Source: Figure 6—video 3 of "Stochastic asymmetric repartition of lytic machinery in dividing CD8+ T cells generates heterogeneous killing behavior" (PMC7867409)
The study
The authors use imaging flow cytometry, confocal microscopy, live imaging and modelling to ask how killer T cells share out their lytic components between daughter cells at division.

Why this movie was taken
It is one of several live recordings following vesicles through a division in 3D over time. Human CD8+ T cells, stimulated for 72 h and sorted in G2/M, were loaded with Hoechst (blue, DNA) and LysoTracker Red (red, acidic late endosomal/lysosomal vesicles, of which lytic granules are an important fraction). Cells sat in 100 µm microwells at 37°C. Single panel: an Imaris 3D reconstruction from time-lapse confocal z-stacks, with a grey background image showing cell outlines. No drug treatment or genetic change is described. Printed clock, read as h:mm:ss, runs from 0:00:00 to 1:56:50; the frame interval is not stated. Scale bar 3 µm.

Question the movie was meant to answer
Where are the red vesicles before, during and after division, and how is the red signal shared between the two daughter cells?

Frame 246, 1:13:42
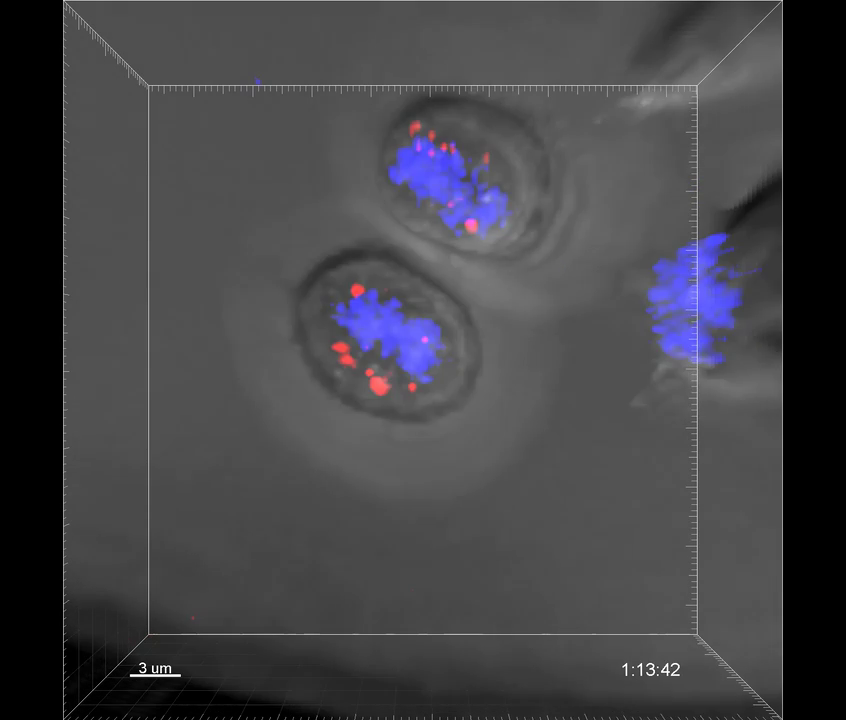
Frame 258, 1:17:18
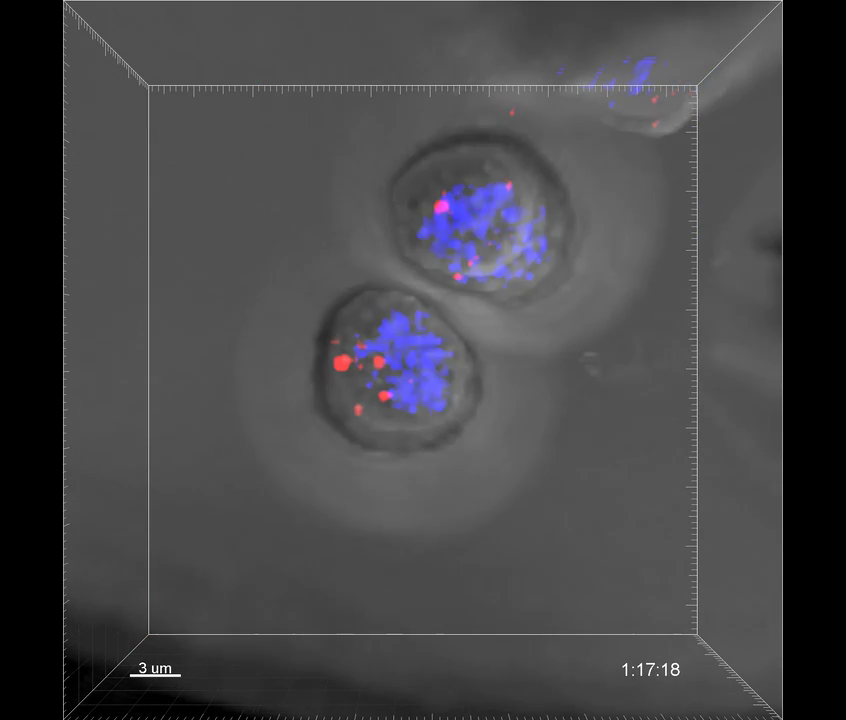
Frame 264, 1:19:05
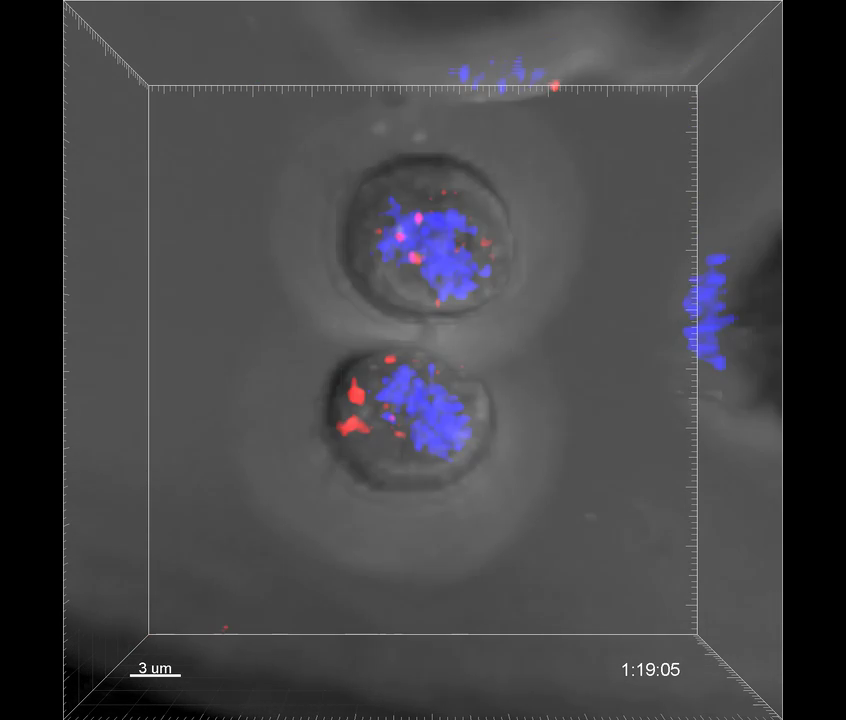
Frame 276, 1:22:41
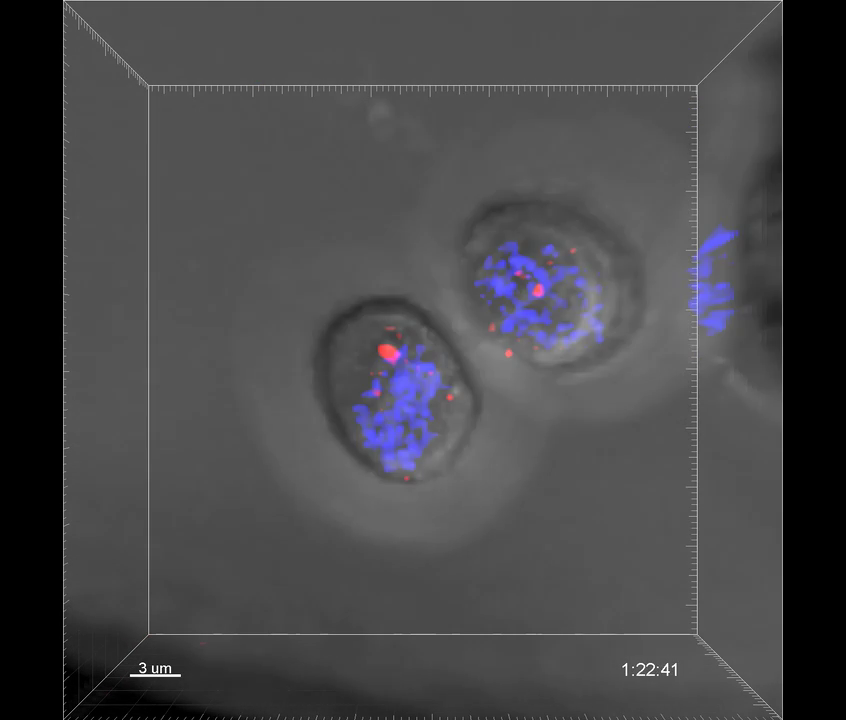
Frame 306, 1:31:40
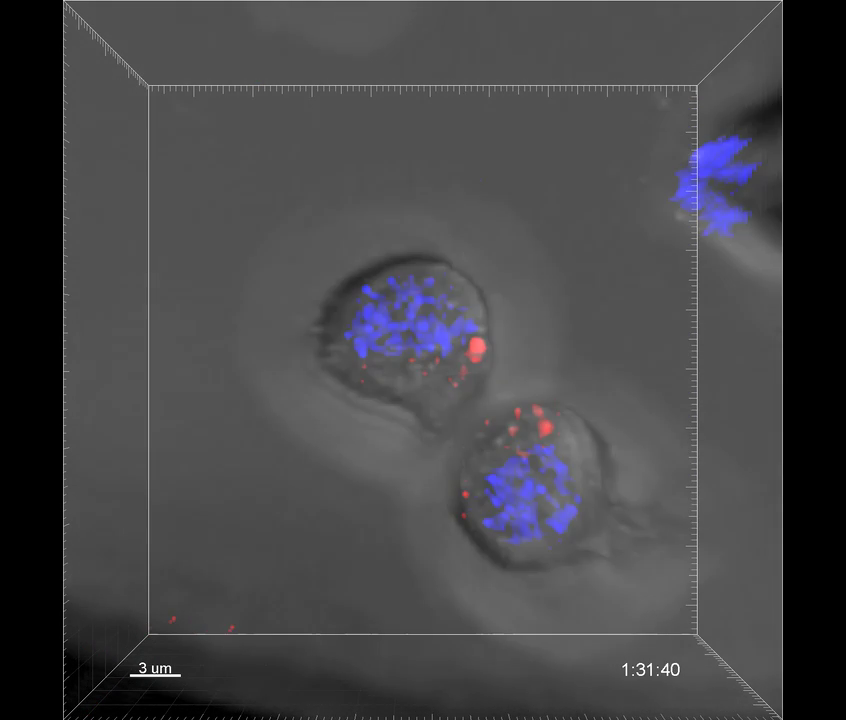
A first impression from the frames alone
Acidic vesicles relocate after telophase to the side facing the sister and stay there through changes of cell shape. Seen in frames: at 1:13:42 the first daughter's larger LysoTracker bodies lie away from its sister. By 1:20:53-1:22:41 most lie on its sister-facing half, and from about 1:24 this dominates in both cells, despite scattered views in the sister at 1:29:53 and 1:40:40. It holds when cells are round (1:33, 1:42, 1:55), stretched (1:53) and while the pair turns. The bodies also slide along the DNA, so whole-cell rolling is not the only process. Established: lytic granules follow the centrosome in T cells, and centrioles in some cell lines move toward the bridge after telophase. Inference: centrosomes may move toward the old furrow and carry the vesicles, leaving two sister killers with their acidic stores facing each other. A shared rear or uropod position is the main alternative, but facing-side placement appears before clear migration.

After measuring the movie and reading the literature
Killer-cell sisters can end with vesicles facing
In one dividing human killer T cell, the acidic vesicles of both daughters come to face the sister about 15-20 minutes after division and stay there for half an hour; of two other divisions followed long enough, one shows facing vesicles for a while and one does not.

Three divisions could be followed long enough, and the result is split. Both daughters' vesicles face the sister in 2 of 3, stably in 1, and not in the third. The cause cannot be tested here: no centrosome, microtubule or midbody label exists in the live movies, and rolling of the cells cannot be excluded in a 2D view.

In interphase a killer T cell's acidic vesicles, lytic granules among them, gather near the centrosome. In the main movie the division image is at 1:06:30. In the first daughter almost all vesicles lie away from the sister until 1:17:18, then reach a facing fraction of 0.92 at 1:20:53. The sister starts scattered rather than away, faces from 1:24:29, and lapses at 1:22:41 and 1:29:53. From 1:31:40 the means are 0.96 and 0.93; thresholds and object counts agree, and random placement gives 0.50. The pair turns by about 260 degrees and the vesicles keep facing inward. This is one consistent pair, not twenty tests.

In video 5 the first division gives 11 of 12 cell-images at 0.85 or more, 18-32 minutes after furrowing. Some of its vesicles already faced the furrow at the start, so it repeats the position, not the switch. Non-sister neighbours give a mean of 0.61, with 26% of 27 cell-images that high, so facing a neighbour is not unique to sisters. The second division goes against the claim: one daughter stays distal to the end and the other becomes lateral. That pair had bridged, compact DNA and may be unhealthy, which is a guess and not grounds to drop it.

The best-supported inference is an organelle pole or cell rear on the old-furrow side. At 1:53:15 both main-movie cells are stretched with vesicles in their facing tails, and interphase neighbours in Figure 2B have CD107a beside a tubulin focus. The first reader's sliding along the DNA is weak: the vesicle-to-nuclear-axis angle falls in the first daughter but rises again, and shows no trend in the sister.

The paper reports sharing and no pattern before or during division. Figure 6C ends before the change, and author response image 1 plots only fold differences. The nearest paper opened describes centrioles moving along the nucleus toward the bridge in epithelial cells. What is left as new is a position of acidic vesicles in a few human CD8+ T cell sisters. More divisions in 3D with a centrosome label would decide it.

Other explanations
(1) Uropod only, sisters crawling apart with rears facing: for, the stretched shapes from 1:38 and the MTOC in the T-cell uropod in an abstract; against, facing begins in round cells, though weak polarity may be invisible. About 0.35, overlapping the best explanation. (2) Whole-cell rolling: vesicle direction in A turns about 270 deg in the lab frame in about 25 min while the sister direction turns about 110 deg, as rolling would give. Against: vesicle-to-nuclear-axis angle in A falls from 75-84 to 12-23 deg. But it returns to 51-86 deg at 1:33-1:37, the same angle in B scatters from 3 to 90 deg with no trend, and the nucleus is rounding, so the first reader's 'sliding along the DNA' is not established. Not excluded, about 0.3; rolling alone does not explain why facing is then kept. (3) Sister treated as a synapse target: no evidence, 0.05. (4) Chance or general neighbour contact: 2 of 3 divisions, and a non-sister control of mean 0.61 rather than 0.50, leave about 0.25 for the general claim. (5) Threshold or assignment artefact: excluded for the main movie. (6) Nucleus displaced away from the contact: not separated, because cell outlines were not segmented.

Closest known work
Nearest opened: PMC2893098 (passages read): centrioles in HeLa, MCF 10A and KP-7.7 leave the pole, in 44-75% of cells along the nuclear envelope, usually toward the bridge; reaching it is occasional and cell-line dependent. Same: direction and stage. Differs: centrioles, epithelial cells, no lysosomes. PMC8933627 (passages read): centrosome moves to the bridge with Rab11 endosomes in zebrafish and HeLa. Differs: recycling endosomes, not acidic vesicles, not T cells. PMC7867409 (source, read in part): vesicle share, not position after division. PMC3826749, PMC4386920 (not opened, abstract openings): MTOC or MID1 at the T-cell uropod, no division. Left as new: facing acidic vesicles in sister human CD8+ T cells in 2 of 3 divisions, as a position only. Nine literature searches found no such report, which is a limited test.

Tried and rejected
Threshold and midline-assignment bias: rejected. Shuffle p values: not used, since smooth motion makes images dependent. Nuclear axis as proof against rolling: rejected; see rivals. Video 4: division near 1:30 leaves about 7 min among crowded neighbours. Video 5 division 1 after 0:52:32: one daughter reads 0.06 at 0:54:49, but seeds are unreliable there and nuclei become hollow rings near 1:02, so it is reported but not used either way; 0:47:58 was not measured. Early division 1: 0.25-0.86, with 0.37 and 0.25 in one daughter at two adjacent times. Division 2: fractions 0.00-0.01 in both daughters for the first five images; later the lower daughter stays <=0.04, and the other reads 0.91 at frame 138 (doubtful seed; 0.00 in the next image), 0.13, 0.26, then 0.73 and 0.90 at frames 162-168, where its direction is still lateral (-77 deg, cosine about 0.2). Non-sister control was few cells seen repeatedly.

